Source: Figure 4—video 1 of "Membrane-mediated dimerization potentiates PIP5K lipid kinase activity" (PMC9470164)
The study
The authors use purified proteins on artificial supported lipid bilayers on glass, with no cells present, to study how the human lipid kinase PIP5KB binds membranes, what oligomeric state it is in, and how this relates to its activity in making the lipid PI(4,5)P2.

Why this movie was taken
To follow individual membrane-bound kinases at high time resolution by single-molecule TIRF microscopy, which lights up fluorophores at or near the membrane. The protein is wild-type PIP5KB fused to the fluorescent protein mNeonGreen (mNG), at 100 pM in solution, on a bilayer of 96% DOPC and 4% PI(4,5)P2. Shown in greyscale; bright spots are mNG signal, and a spot's brightness reflects how many fluorescing mNG it contains. mNG can photobleach during imaging. The frame appears to hold two fields side by side; the paper does not say how they differ, and they may be two examples of the same condition. The printed clock runs from 0.0 to 2.9 sec; many file frames are repeats. Scale bar 1 µm.

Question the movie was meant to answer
How do single membrane-bound kinase molecules move and behave relative to one another over time, and does the brightness of individual spots change?

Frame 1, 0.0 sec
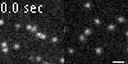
Wild-type PIP5KB is sitting on a fluid lipid bilayer as individual membrane-bound particles, each reported by its mNG tag. PIP5K enzymes phosphorylate PI(4)P to make PI(4,5)P2, and other work shows that they bind this product more tightly than PI(4)P (PMC11405805), which helps hold them on the membrane. Here the bilayer supplies 4% PI(4,5)P2 in DOPC and no PI(4)P, so the movie isolates docking, lateral diffusion and kinase–kinase encounters from lipid production. TIRF picks out kinases at the membrane because they dwell there, while those in solution move too fast to form spots.

At the start, about a dozen clear particles occupy the left field and about nine the right, roughly 0.4 per µm². That is far below the ~100 per µm² at which PIP5K is reported to dimerize appreciably (PMC11405805), so stable dimers should be rare here. Several particles lie as close neighbours, with centres about 0.35–0.7 µm apart. A protein dimer spans only nanometres, so these pairs are separate particles; a true dimer would be one spot with up to twice the signal. Two particles are clearly dimmer than most. That could reflect one versus two fluorescing mNG, but also motion or landing during exposure, so a single frame cannot assign oligomeric state. Following whether neighbours merge, travel together or separate, and whether brightness changes in steps, will test this.

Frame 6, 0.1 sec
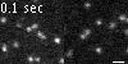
The kinases are diffusing laterally in the bilayer while staying bound. Most particles can be matched across this interval, with shifts from almost nothing to about 0.3 µm in different directions, as expected for Brownian motion. Such steps suggest a diffusion coefficient of very roughly 0.1 µm²/s, though one step is a poor estimate. Lipids in similar bilayers typically diffuse at 1 µm²/s or more, so each kinase is probably slowed by holding several lipids.

The neighbours do not behave alike. One pair on the left separates slightly and changes orientation, while a pair in the right field draws closer, arguing against rigid complexes. The lower-left pair now forms one elongated spot, but its total signal is about a third below that of the two kinases together, so one partner may already be fading rather than binding the other.

Signal from single particles is not constant. An isolated left-field kinase brightens about 1.7-fold and a faint one near the bottom becomes bright. The second may have landed partway through the earlier exposure; the first could be an mNG fluctuation or a second kinase landing on the same spot. Neither single change establishes dimerization.

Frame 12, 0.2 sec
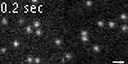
The kinases keep diffusing independently, and so far proximity has not led to stable association. In the upper-left group one neighbour stays nearly still while the other moves away, widening their gap from about 0.5 to 0.75 µm. The close pair in the right field rotates to a new orientation yet stays resolved about 0.45 µm apart.

Two close pairs have instead lost a member. Beside the upper-left group, the two-lobed signal, which carried about two kinases' worth of mNG at 0.0 sec, is now one compact spot with the signal of one. The elongated pair at lower left is now one spot dimmer than a typical single kinase. Fusion should roughly add the two signals, so bleaching or unbinding of one partner fits better than dimerization in both cases.

The brightest left-field particle falls back to its 0.0 sec brightness while staying bound. Its high value lasted only one time point, so this is a passing fluctuation or brief overlap rather than one of two mNGs bleaching. Another kinase has brightened and the newcomer near the bottom edge has faded, so fluctuations go both ways; only a lasting drop would support a bleaching step.

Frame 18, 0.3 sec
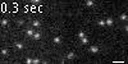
The kinases keep diffusing while bound, and close approach still does not lead to lasting association. In the upper-left group two kinases each move about 0.3 µm while the third barely shifts, so the group is reshuffled rather than carried along as one complex. In the right field the tight pair widens to about 0.55 µm, while the upper pair closes from roughly 0.9 to 0.65 µm and stays resolved.

The isolated bright kinase on the left moves about 0.35 µm and becomes dimmer and streaked, its tail pointing back along its path. Its total signal stays at the level of one kinase, so movement during exposure probably spread its light, and a lower peak need not mean a bleached mNG. The dim lower-left particle has become somewhat brighter and more compact, yet still carries no more than a single kinase's signal. That keeps loss of its neighbour as the better reading and leaves little support for a two-mNG dimer there. One right-field kinase is drifting out of view, so disappearance at an edge need not mean unbinding.

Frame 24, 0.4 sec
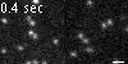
Docked kinases keep exploring the bilayer independently, and one has now lost its signal. The particle near the right edge of the right field, bright at 0.3 sec, leaves almost nothing behind. mNG bleaching, a blink or unbinding could each explain this. Because it was about 0.4 µm from the border, a large step out of view is also possible. A one-step loss would suit a single fluorescing mNG, but also a dimer leaving whole.

Encounters continue without visible merging: the upper-left pair closes from about 0.65 to 0.45 µm and the upper-right pair to about 0.5 µm, all four particles still resolved. The lower-right kinase shifts about 0.4 µm and becomes dim and stretched along its path, again consistent with motion blur.

A faint particle appears beside the upper-left group while another faint one to its left goes dark. One kinase would have had to jump about 0.75 µm, several times the usual step of about 0.15 µm, and the newcomer is the brighter of the two. An unrelated landing beside a blink or loss is therefore more likely.

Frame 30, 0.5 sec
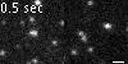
Diffusion has now brought two kinases together within optical resolution. The upper-right pair, about 0.5 µm apart at 0.4 sec, becomes one compact spot clearly brighter than either partner was. Unlike the earlier lower-left case, the signals add: the total is at least as large as that of the two partners before, as expected for two fluorescing mNGs at one place. This is the best dimerization candidate so far, but chance overlap within about 0.25 µm looks the same in one frame. Sustained brightness and shared movement would favour binding; prompt separation would favour a passing encounter.

The upper-left pair also closes, to roughly 0.25 µm, but still shows two lobes, while the lower pair in the right field narrows to about 0.45 µm and remains resolved.

Two isolated left-field kinases fade sharply. Each keeps only about a third of its total signal, so smearing by motion does not explain it; bleaching, blinking or unbinding partway through the exposure could. The faint kinase that went dark at 0.4 sec is visible again almost in place, which fits a blink and makes a jump to the upper-left group unlikely. A particle appears at that field's right side, probably a new landing.

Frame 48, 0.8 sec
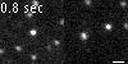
Kinases that met on the bilayer are now staying together, as expected for dimerization on the membrane. The upper-right spot remains compact and bright for 0.3 sec. The upper-left pair and the lower right-field pair have each become one brighter spot by 0.6 sec and stay joined, though the latter elongates slightly at 0.8 sec. In all three cases the merged particle carries about the summed signal of its two partners, nearly twice that of a single kinase, even with its brightest points clipped. Two independent kinases moving like the single ones here would stay this close for 0.3–0.4 sec only about one time in ten, so three such encounters make chance overlap less likely.

The merged particles step only about 0.05 µm per 0.1 sec, against about 0.15 µm for single kinases. A stronger grip on the membrane or locally slow bilayer could cause this, and the tracks are short.

Binding is still turning over: two lower right-field kinases fade out by 0.8 sec, through bleaching or unbinding, while newcomers appear. The two left-field kinases that faded at 0.5 sec regained full signal in place by 0.6 sec, so they had blinked; mNG is known to switch on and off reversibly (PMC6031688).

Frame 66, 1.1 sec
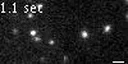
The merged kinases remain together and move little, which strengthens the case for membrane-bound dimers. All three bright particles persist through this interval, so the upper-right pair has now stayed merged for about 0.6 sec and the others for about 0.5 sec. Independent kinases at single-kinase mobility would do so only a few per cent of the time. Net shifts of only about 0.05–0.2 µm in 0.3 sec suggest diffusion several-fold slower than for single kinases. Doubling the number of gripped PI(4,5)P2 lipids should slow a particle only about twofold, and other work favours only one kinase domain of a PIP5K dimer engaging the membrane (PMC11405805). Extra lipid grip is therefore an uncertain cause; a locally slow patch of bilayer is another possibility.

The lower right-field particle, stretched at 0.8 sec, is compact again, so any parting was brief. The upper-right one is now elongated, which could be motion blur or the start of separation.

Dimmer kinases turn over faster. Several disappear, including two in the lower left field, by unbinding, bleaching or, near borders, drifting out. A kinase appears about 0.6 µm from the left dimer candidate with the signal of a single molecule. It is a new landing rather than a departing partner, because the candidate's own signal does not fall.

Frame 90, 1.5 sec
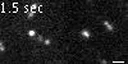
Association between membrane-bound kinases now looks reversible. The upper-right particle broadens at 1.2 sec and resolves into two dimmer kinases by 1.3 sec, which are about 0.5 µm apart at 1.4 sec and still distinct now. The two together carry the same total signal as the merged particle did, so the partners have parted rather than unbound or bleached. Once apart they move faster again, one by about 0.3 µm in 0.1 sec. A weak dimer lasting roughly 0.7 sec would explain this, although two slow kinases lingering together cannot be excluded.

The lower right-field particle also shows two lobes about 0.4 µm apart at 1.2 sec, is compact at 1.4 sec and stretches again now. Its kinases may separate and rebind, or motion blur may stretch one complex.

The left-field bright particle stays compact and nearly still, with no loss of signal, making it the most stable dimer candidate. Its neighbour, no brighter than a single kinase, drifts away and dims without joining it. Two kinases appear at that field's left border, probably by diffusing in or landing.

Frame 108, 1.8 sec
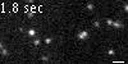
The lower right-field particle is now clearly two kinases, so motion blur of one complex no longer explains its recurring stretch. It shows two lobes about 0.4 µm apart at 1.6 sec and two separate spots of similar brightness about 0.5 µm apart at 1.7 sec, then the partners close to about 0.4 µm. That gap is far beyond a dimer's size. Repeated weak binding and release would explain this, but so would two slow kinases wandering near each other.

The separated upper-right kinases drift from about 0.45 to 0.65 µm apart without rejoining. That they linger nearby without binding shows that proximity alone, even over several tenths of a second, is weak evidence for dimerization.

The left-field bright particle, merged since 0.6 sec, stays compact and nearly still with no lasting drop in mNG signal, so it remains the strongest dimer candidate. A dim kinase nearby becomes compact without joining it. At lower right, a kinase faint at 1.7 sec is bright at 1.8 sec, probably having landed partway through the earlier exposure.

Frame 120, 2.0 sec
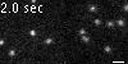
The lower right-field kinases are now parting, so any complex they formed was short-lived. Their gap grows from about 0.4 µm at 1.8 and 1.9 sec to about 0.6 µm at 2.0 sec, and both partners stay on the bilayer. The upper-right pair shows how neighbours meet without binding: they close to about 0.5 µm at 1.9 sec, stay resolved, then spread to about 0.9 µm. Of the three merged particles, only the left-field one remains joined.

That left-field dimer candidate still moves only about 0.1 µm, but it looks slightly smaller and dimmer at 2.0 sec. This could be the start of an mNG bleaching step or just fluctuation, and needs a lasting drop to count. A single kinase near the left border covers about 0.3 µm per 0.1 sec, so it remains far more mobile.

The kinase below the dimer fades and is gone by 2.0 sec, by unbinding or bleaching; its neighbour does not brighten, so merging is unlikely. A faint right-field kinase brightens and persists, probably a landing.

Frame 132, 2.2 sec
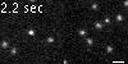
The kinases that had lingered together in the lower right field have now escaped one another, which ends that dimer candidate. Their gap widens steadily from about 0.65 µm to 0.9 and then nearly 1.0 µm, mostly because one partner moves while the other barely shifts, so no bond links them. The former upper-right partners also spread, to about 1.1 µm, and one of them now drifts toward a different neighbour without touching it. Diffusion is thus reshuffling who can meet whom.

The left-field dimer candidate is compact and bright again at its centre, but its total mNG signal at 2.1–2.2 sec is still about 15–30% below its level before 1.9 sec. That is too small for the loss of one of two equal fluorophores, and may reflect fluctuation or short mNG dark periods. It has stayed merged for about 1.6 sec and again moves only about 0.1 µm per 0.1 sec or less. This is consistent with a more stable complex, yet some single kinases are now just as slow, so slowness alone cannot identify a dimer.

A particle brightens at the bottom border, by landing or diffusing in.

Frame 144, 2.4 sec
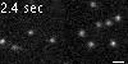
The most stable dimer candidate has lost much of its mNG signal without leaving the membrane, as expected if one of two fluorophores went dark. The left-field particle drops abruptly at 2.3 sec and recovers only partly at 2.4 sec, to about the level of nearby single kinases. No second kinase appears beside it, so visible separation is unlikely. It stays within about 0.1 µm of its earlier position, which fits bleaching within an intact dimer, but one partner unbinding could look the same, and two dim time points do not rule out a blink.

In the right field, a former upper-right partner and its new neighbour close from about 0.9 to 0.5 µm, then return to about 0.9 µm, still resolved: an encounter without lasting binding. The lower pair continues apart, to about 1.2 µm.

One lower-left kinase moves about 0.5 µm, then becomes faint and smeared, suggesting fast motion or loss during exposure. Three particles disappear at the borders, where drifting out and unbinding look alike.

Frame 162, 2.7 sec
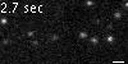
Kinases are now mostly losing signal or turning over rather than finding new partners. The left-field dimer candidate stays close to its earlier position and remains dim through 2.7 sec, at about a third of its earlier signal. Five dim time points make a brief blink less likely and favour lasting loss of one mNG, by bleaching or by one partner unbinding from the membrane. It still moves only about 0.05 µm per 0.1 sec, as slowly as before the drop, whereas the upper-right partners sped up once they parted. This leans toward an intact dimer with one dark mNG, but a single kinase held at a slow site would look the same.

In the upper right, one kinase nearly vanishes by 2.5 sec and its neighbour by 2.7 sec, each within about one frame, fitting unbinding or single-mNG bleaching. The lower-right kinase brightens at 2.7 sec, but the fading one was about 1 µm away and leaves a trace in place, so merging is unlikely. The former lower pair remains about 1.0–1.2 µm apart.

Near the left border, a bright kinase fades in place while another brightens about 1.7 µm away. The newcomer was already faintly visible at 2.6 sec, when the first was still bright, so they are separate molecules.

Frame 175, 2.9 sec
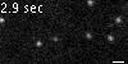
The left-field dimer candidate has now lost the rest of its signal, completing a two-stage decline: a drop at 2.3 sec, a dim plateau, a trace at 2.8 sec, and nothing clear by 2.9 sec. This fits two mNGs in one complex going dark in turn, or one partner unbinding before the other is lost. A kinase about 0.8 µm away brightens while that trace is still visible, so it is probably a new landing rather than the same particle.

In the lower right field, the separated kinases meet again, closing from about 1.0 to 0.5 µm, then leave a single spot no brighter than one partner. As it lies beside the upper partner's last position, loss of the other by unbinding or bleaching fits better than rebinding.

The lower-right kinase dims and partly recovers, a fluctuation. Overall, diffusion brings kinases together repeatedly but few stay joined; one long-lived candidate supports weak dimerization without proving it.

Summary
PIP5KB docks on a fluid bilayer containing its product lipid, PI(4,5)P2, diffuses laterally, meets other kinases and leaves or goes dark. At 0.0 sec just over twenty mNG-marked particles occupy the two fields, about a dozen on the left and nine on the right. Single kinases step about 0.15 µm, and up to about 0.4 µm, per 0.1 sec (roughly 0.1 µm²/s), and through 0.4 sec most close neighbours stay resolved, while two left-field pairs lose a member. At 0.5–0.6 sec three pairs merge into spots carrying about the summed signal of their partners, and these persist at 1.1 sec while many dimmer particles have gone. Two of these merged particles later divide: the upper-right one by 1.3 sec, with total signal conserved, and the lower right-field one clearly by 1.7 sec, after showing two lobes at 1.2 sec. The left-field one stays merged for about 1.6–1.7 sec, drops to about a third of its signal at 2.3 sec, stays dim and is lost by 2.9 sec. New kinases land throughout, but only about eight particles remain at the end, through unbinding, bleaching or drifting out of view. Weak, reversible dimerization on the membrane explains this best, although lingering unbound pairs could mimic part of it.

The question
The movie answers this partly. It shows clearly that bound kinases diffuse, approach, merge and separate: compare the resolved pairs at 0.4 sec, the bright spots at 1.1 sec and the separated kinases at 2.2 sec. Brightness does change. It nearly doubles at merging (0.5–0.6 sec), and the left-field candidate falls in two stages (2.3 and 2.8–2.9 sec), as expected for two mNGs. Independent kinases at single-kinase mobility would rarely stay unresolved for 0.6 sec (a few per cent of encounters), so chance overlap is an unlikely explanation, though not for pairs that happen to be slow. The movie does not prove direct binding, because optical resolution is far coarser than a dimer and single kinases also blink and fluctuate. Bleaching and unbinding look alike, and a few pairs at about 0.4 kinases per µm², far below the ~100 per µm² reported for appreciable dimerization (PMC11405805), cannot give a dimerization constant.

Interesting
1. Merged kinases step about 0.05 µm per 0.1 sec, nearly tenfold lower diffusion than single kinases, and the upper-right partners speed up again after parting. Extra PI(4,5)P2 grip is an uncertain cause: twice the lipids would slow a particle only about twofold, and other work favours one membrane-engaged domain per dimer (PMC11405805). Slow patches of bilayer, where kinases then linger and meet, could reverse cause and effect. Confidence is moderate for the slowing, low for its cause. Many tracks of wild type and the dimerization-deficient D51R mutant, mapped onto lipid mobility, would test this.

2. At 1.1 sec the merged particles remain while many dimmer ones have gone. Dimerization may prolong membrane dwelling, which could give positive feedback on recruitment. Confidence is low: two mNGs also stay visible longer than one, and most dye-labelled PIP5KB dwells only about 0.8 sec on 2% PI(4,5)P2 (PMC11405805), so such losses are expected anyway. Dwell times could be measured at several laser powers and kinase densities, to correct for bleaching.

3. The lower right-field partners part, close up and meet again (1.2–2.9 sec). Slow two-dimensional diffusion may favour repeated encounters and rebinding, or the partners may simply wander nearby. Confidence is low. Two-colour tracking with single-molecule FRET, compared with simulated non-interacting particles, would distinguish these.

